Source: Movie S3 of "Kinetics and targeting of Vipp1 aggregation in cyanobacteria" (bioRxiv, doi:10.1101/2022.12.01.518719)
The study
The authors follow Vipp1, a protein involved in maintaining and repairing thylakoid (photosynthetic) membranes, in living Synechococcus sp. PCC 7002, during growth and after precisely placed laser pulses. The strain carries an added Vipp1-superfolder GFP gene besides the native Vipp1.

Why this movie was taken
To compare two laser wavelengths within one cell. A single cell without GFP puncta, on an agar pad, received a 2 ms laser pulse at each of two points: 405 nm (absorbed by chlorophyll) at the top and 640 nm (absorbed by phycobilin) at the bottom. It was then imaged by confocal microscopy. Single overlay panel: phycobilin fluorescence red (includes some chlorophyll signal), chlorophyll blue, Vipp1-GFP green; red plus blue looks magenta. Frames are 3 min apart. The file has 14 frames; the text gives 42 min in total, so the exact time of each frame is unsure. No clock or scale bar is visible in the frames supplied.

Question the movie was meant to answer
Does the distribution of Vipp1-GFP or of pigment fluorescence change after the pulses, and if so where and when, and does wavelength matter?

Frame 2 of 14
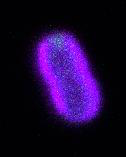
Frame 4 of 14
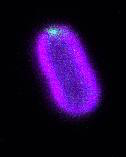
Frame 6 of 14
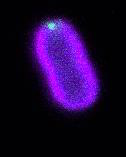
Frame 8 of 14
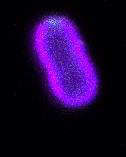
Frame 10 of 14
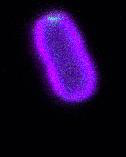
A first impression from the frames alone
Vipp1 gathers only at the pole given the 405 nm pulse, for the whole recorded time. Frames: Vipp1-GFP is enriched at the 405 nm pole in every distinct frame, and no Vipp1 focus appears at the 640 nm pole. The two tips have similar pigment signal, so the asymmetry lies in Vipp1 and not in visible pigment loss. Known: 405 nm light excites chlorophyll but also carotenoids, flavins and porphyrins, while 640 nm light is harvested mainly by phycobilisomes, which can shed excess energy or detach. Inference: Vipp1 may respond to damage within the membrane and not to overload of the surface antenna. Alternatively, the first strong site may take most of a limited Vipp1 pool and leave too little for the second. There is no pre-pulse frame, so a pre-existing polar pool remains possible.

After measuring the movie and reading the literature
Repair protein gathers only where violet laser hit
In the one cyanobacterial cell tested with a violet pulse at one end and a red pulse at the other, the membrane-repair protein Vipp1 gathered visibly only at the violet end for about 40 minutes, although both ends lost and regained similar pigment glow; the paper itself reports exactly this.

The tests that would establish wavelength as the cause (swapped poles, 640 nm alone, matched absorbed dose, more cells) cannot be run on these files. What follows concerns one cell.

Vipp1 is a membrane-remodelling protein that cyanobacteria need to keep thylakoids intact. Here a cell received a 405 nm pulse at its top pole and a 640 nm pulse at its bottom pole, and the first reader saw Vipp1-GFP gather only at the top.

The observation is real. The first frame copies the last, leaving 13 distinct frames. In 13 of 13 the 405 nm pole holds a focus, 7.6-23.6 SD above mid-cell green. At the 640 nm pole 12 of 13 frames lie within mid-cell noise; frame 4 exceeds it slightly (2.78 against 2.51 SD) and this does not persist. Averaging aligned frames shows no hidden focus. Artificial spots at that pole were found in 62 of 65 trials at 2% of the cell's green but only 26 of 65 at 1%, so a very small focus could be missed. The 405 nm focus peaks around frame 4, falls and remains; most green stays diffuse.

Both pulses acted. Pigment at both tips starts dim and recovers at similar rates while mid-cell is flat, with the 405 nm tip slightly ahead in frames 5-8. Pigment loss therefore does not predict where Vipp1 goes. A pre-existing polar pool is unlikely: Fig. 2B, just after the pulses, shows diffuse Vipp1 and pigment gaps at both poles.

The interpretation is only partly supported. Nothing identifies the absorber or places the damage inside the membrane, and absorbed dose was not matched. The alternative that the first site starves the second matters: in Movie S4 the second of two 405 nm sites is near noise in frames 2-4 and weak at frame 7, and pulse order in Movie S3 is not stated. Against it, S4's second site was detectable at frame 5 while the first held 17.7% excess green, yet in S3 the first held 13.5-16.9% from frame 7 and the red site stayed empty. One cell against one cell, in display-scaled video, cannot settle this.

The paper reports the whole main finding: exclusive aggregation at 405 nm, none at 640 nm, persistence for 42 min, similar pigment loss and recovery. The nearest independent work opened is Bryan et al. 2014, where whole-cell high light condenses Vipp1 into puncta within minutes. All three figures were viewed; only Fig. 2 shows this experiment.

This is the published result of Fig. 2, correctly seen. What can be added is caution, not a discovery.

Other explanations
1. The first site captures Vipp1 and silences the second (about 20%). For: in S4 the second 405 nm site is near noise in frames 1-4 (2.0-3.0 SD) and weak again at frame 7 (3.8 SD), strengthening as the first declines; the paper says an occupied cell responds poorly to a second site, with exchange concurrent with release. Pulse order and interval in S3 are not given. Against: at S4 frame 5 the second site is detectable (7.9 SD) while the first holds 17.7% excess green, whereas S3's first site holds only 13.5-16.9% in frames 7-14 and the 640 pole stays at background. This compares one cell with one cell in display-scaled data, and S4's total green falls by nearly half, so it weakens the rival without excluding it.
2. Pre-existing polar pool or pole preference (about 3%). Against: diffuse GFP at 0 min in Fig. 2B; cells without puncta were chosen. Pole history is untested, as poles were not swapped.
3. The 640 nm pulse missed (under 2%). Against: pigment gap at the arrow and recovery there. A dose too weak to injure membrane is part of the best explanation, not excluded.
4. Focus drift, bleed-through or bleaching (under 1%). Pigment is similar at both tips; bleaching would lower, not raise, GFP at the 405 pole.

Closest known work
Nearest: the source preprint 10.1101/2022.12.01.518719 (read): same cell, same finding. Nothing of the main observation is left as new.
Nearest independent paper opened: PMC4297356, Bryan et al. 2014 (passages read): Vipp1-GFP coalesces into puncta near thylakoid and plasma membranes within minutes of high light. Same: light stress turns diffuse Vipp1 into foci. Different: whole-cell high light, no placed pulses, and no wavelength comparison in the passages read.
Not opened, openings only: PMC6208612 and PMC6718569 (cyanobacteria use blue light poorly), PMC13762749 (focal ESCRT-III at wounds in worm epidermis). Two further searches returned no published version and no other subcellular laser test of Vipp1.

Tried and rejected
Pre-existing polar pool (Fig. 2B at 0 min). A hidden persistent 640 nm focus of about 2% of green or more (average negative; injection test). Frame 1 as an early time point (copy of frame 14). Pigment loss as cause of the asymmetry (similar at both tips). "All Vipp1 at the site" (excess at most about 22% of green).

